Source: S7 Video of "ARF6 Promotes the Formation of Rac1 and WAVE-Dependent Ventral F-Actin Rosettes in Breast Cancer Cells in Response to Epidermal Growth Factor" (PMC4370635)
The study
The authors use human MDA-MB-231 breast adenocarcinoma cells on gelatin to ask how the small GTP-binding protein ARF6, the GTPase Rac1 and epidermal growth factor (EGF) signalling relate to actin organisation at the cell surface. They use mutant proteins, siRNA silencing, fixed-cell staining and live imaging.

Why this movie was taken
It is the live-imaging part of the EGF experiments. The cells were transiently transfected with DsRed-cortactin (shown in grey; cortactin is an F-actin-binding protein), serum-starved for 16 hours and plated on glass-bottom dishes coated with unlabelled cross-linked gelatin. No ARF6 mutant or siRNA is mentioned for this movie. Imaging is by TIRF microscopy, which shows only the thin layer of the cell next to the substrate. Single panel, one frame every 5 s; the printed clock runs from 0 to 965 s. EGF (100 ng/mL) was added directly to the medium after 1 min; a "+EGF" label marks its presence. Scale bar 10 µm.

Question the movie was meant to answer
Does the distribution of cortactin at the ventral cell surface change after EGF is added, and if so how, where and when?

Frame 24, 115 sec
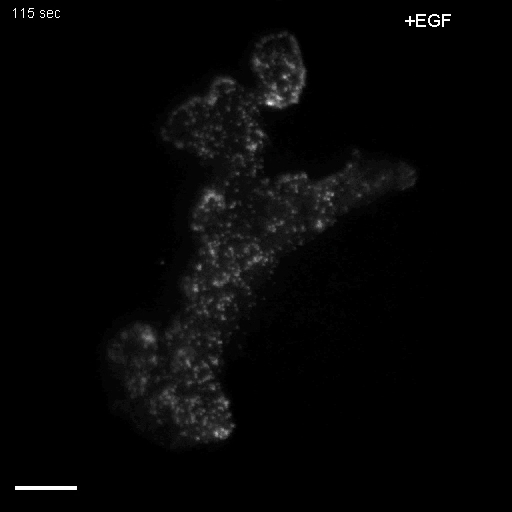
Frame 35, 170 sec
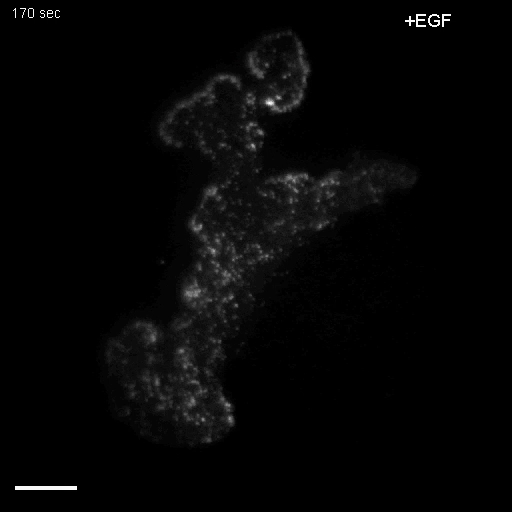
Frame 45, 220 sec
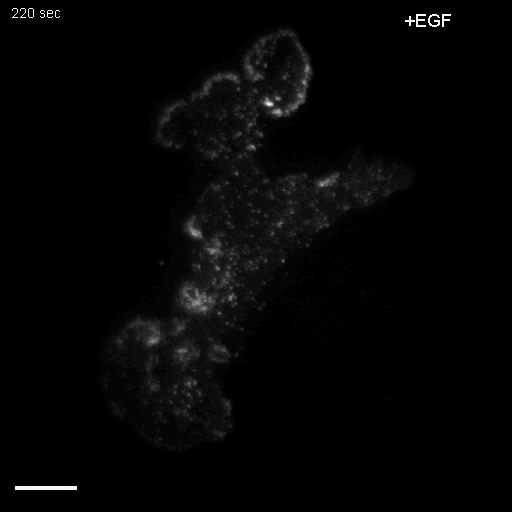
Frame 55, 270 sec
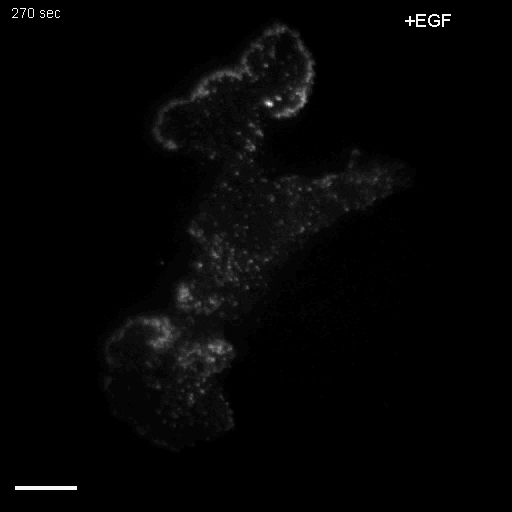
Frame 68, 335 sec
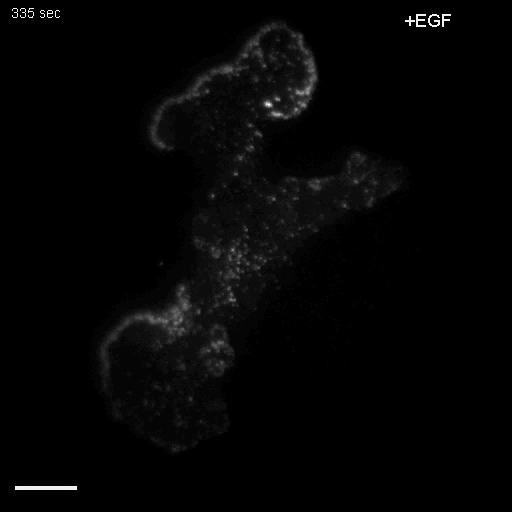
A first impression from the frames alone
The late lamellipodial rim seems to start from a ventral cortactin cluster touching the edge. Seen: after EGF the large lamellipodium has no continuous rim for over three minutes. A thick inner hook or cluster brightens at its neck end (190-245 s). A band then spreads from that end along the upper arc and down the left margin (about 275-335 s), while the hook opens into a mottled cluster that meets the neck-flank rosette. Known: in other cells, ventral actin waves that reach the edge can drive protrusion. Inference: the rosettes and the peripheral rim may be one excitable Arp2/3 system, with the ventral burst seeding the edge. That would make the rim's delay a travel or ignition time, not slow EGF sensing.

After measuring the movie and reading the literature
Cell rim regrows sideways from one end
In one breast cancer cell whose largest protrusion lost its bright cortactin rim when EGF was added, one stretch of the rim came back as a band lengthening along the edge from a bright patch already there in the first frame after EGF, while other stretches restarted separately.

What cannot be decided comes first. This is one cell, one movie and one marker, with no perturbation, so nothing here tests cause. The only check inside the cell of whether a surviving fragment seeds new rim is split, 1 of 2.

Across the step from 60 to 65 s, when EGF was added, the cell's largest protrusion lost almost all of its bright cortactin rim. The view also shifts by about 25 pixels there, so the clock may hide a pause.

The upper-left stretch then came back in order. Half-maximum signal arrived at about 290-300 s on the upper arc, 330-350 s on the shoulder and 430-510 s on the left side, and the order holds at five fixed thresholds. It is not a clean front: at high thresholds the shoulder rises nearly together, two ends of the stretch are out of order, and the edge was already creeping outward before the rim was bright. The directional spread the first reader saw is nevertheless real.

The claimed seed is weaker. The 'hook' does not flare at 190-245 s; it is bright from 65 s and changes little until the band starts. The neck-flank rosette peaks near 200 s about 10 um away and bridges to the hook only from about 325 s. Of three rim starts noted in this lobe, one was at the hook; a left patch and a lower-margin fragment started without a cluster. This partly meets the reader's own refutation test.

My preferred account is spread along the edge from that early patch, with the rosette joining later, at about 0.45. Against it, a second bright fragment at the lower-right corner, which overlaps the old rim better than the hook does, simply faded. The hook may therefore be new material, not a remnant. A ventral cluster igniting the edge, or graded recovery with nothing travelling, each remain at about 0.25. Slow EGF sensing is unlikely, as another lobe of the same cell regained its rim by about 170-195 s.

Two of four other movies, S2 and S6, show ventral clusters becoming rims, but at one-minute intervals without EGF.

The source paper already reports rosettes merging with the edge, proposes a role in lamellipodium formation and shows this cell in Fig 4C. Lateral edge waves and ventral waves that make protrusions are known. What remains new is a description of one stretch in one cell. Scoring many EGF-treated cells at 5-s steps for where rims restart would test it.

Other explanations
1. Ventral rosette ignites the edge (first reader). For: the hook opens into a rosette-like cluster as the band starts; S2 and S6 show ventral clusters becoming rims; the hook itself could be counted as a ventral cluster, since it was not shown to be a rim remnant. Against: present about 215 s before the rim without clear brightening; neck-flank rosette arrives late; other stretches start without a rosette. About 0.25.
2. Graded timing of recovery around the margin (adhesion, tension, Rac1 level) with nothing passing along it. For: independent patches, the 134-170 deg stretch rising together at high threshold, the faded corner fragment, edge creep before the rim. Against: a continuous lengthening band. About 0.25; not separable without perturbation.
3. TIRF height: the margin re-touches the glass progressively. For: abrupt rim loss across the EGF step. Against: dim lobe signal reaches the edge throughout, fine puncta stay sharp, edge moves outward. Not tested by a membrane or height marker. About 0.04 as the main cause.
4. Drift, splice, bleaching or display artefact: speck outside the cell moves at most 3 px from 65 s on; no duplicates; the only jump precedes the event. About 0.01.
Separately, slow EGF sensing as the reason for the delay: against, the cell's puncta rearrange by 65-125 s and the upper-left lobe's rim is back by about 170-195 s. This is a comparison of two lobes in one cell.

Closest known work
Nearest opened: PMC4370635 (source; same cell, same idea that edge rosettes feed lamellipodia) and PMC3914813 (opened; introduction cites lateral protrusion waves round the perimeter in many cell types, and ventral F-actin waves in Dictyostelium and neutrophils that form a protrusion on hitting the perimeter; models filament density 'infecting' neighbouring margin). What is left as new: only the description, in one EGF-treated cell, of rim loss followed by ordered return along one stretch from a patch present from the first post-EGF frame.
PMC3206032 (opened): ventral F-actin waves in U2OS, mean 1.61 um/min, independent of the cell edge; the band here is at the edge and faster (about 6-16 um/min, inferred).
PMC5902610 (search abstract only, not opened): growth-factor-induced circular dorsal ruffle waves behaving as excitable; dorsal.
PMC7380942 (search abstract only, not opened): RhoGTPase waves at leading and trailing edges.

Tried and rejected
Dropped after re-check: the claim that a surviving patch acts as a 'memory site', because the second fragment (lower-right corner) faded without giving a band and the hook does not sit exactly on the old rim. The first outline tracer failed and its kymograph was discarded. The later outline runs a few px outside the rim and fails on scattered late frames, so radii were median filtered and a 26 px band was measured. Isolated early crossings from weak spots (for example 280 deg at 220 s) were not used. Hook position after about 265 s mixes hook and arc, so only earlier values test brightening. The ray scan of the upper-left lobe was noisy and only supports what is seen in a check.

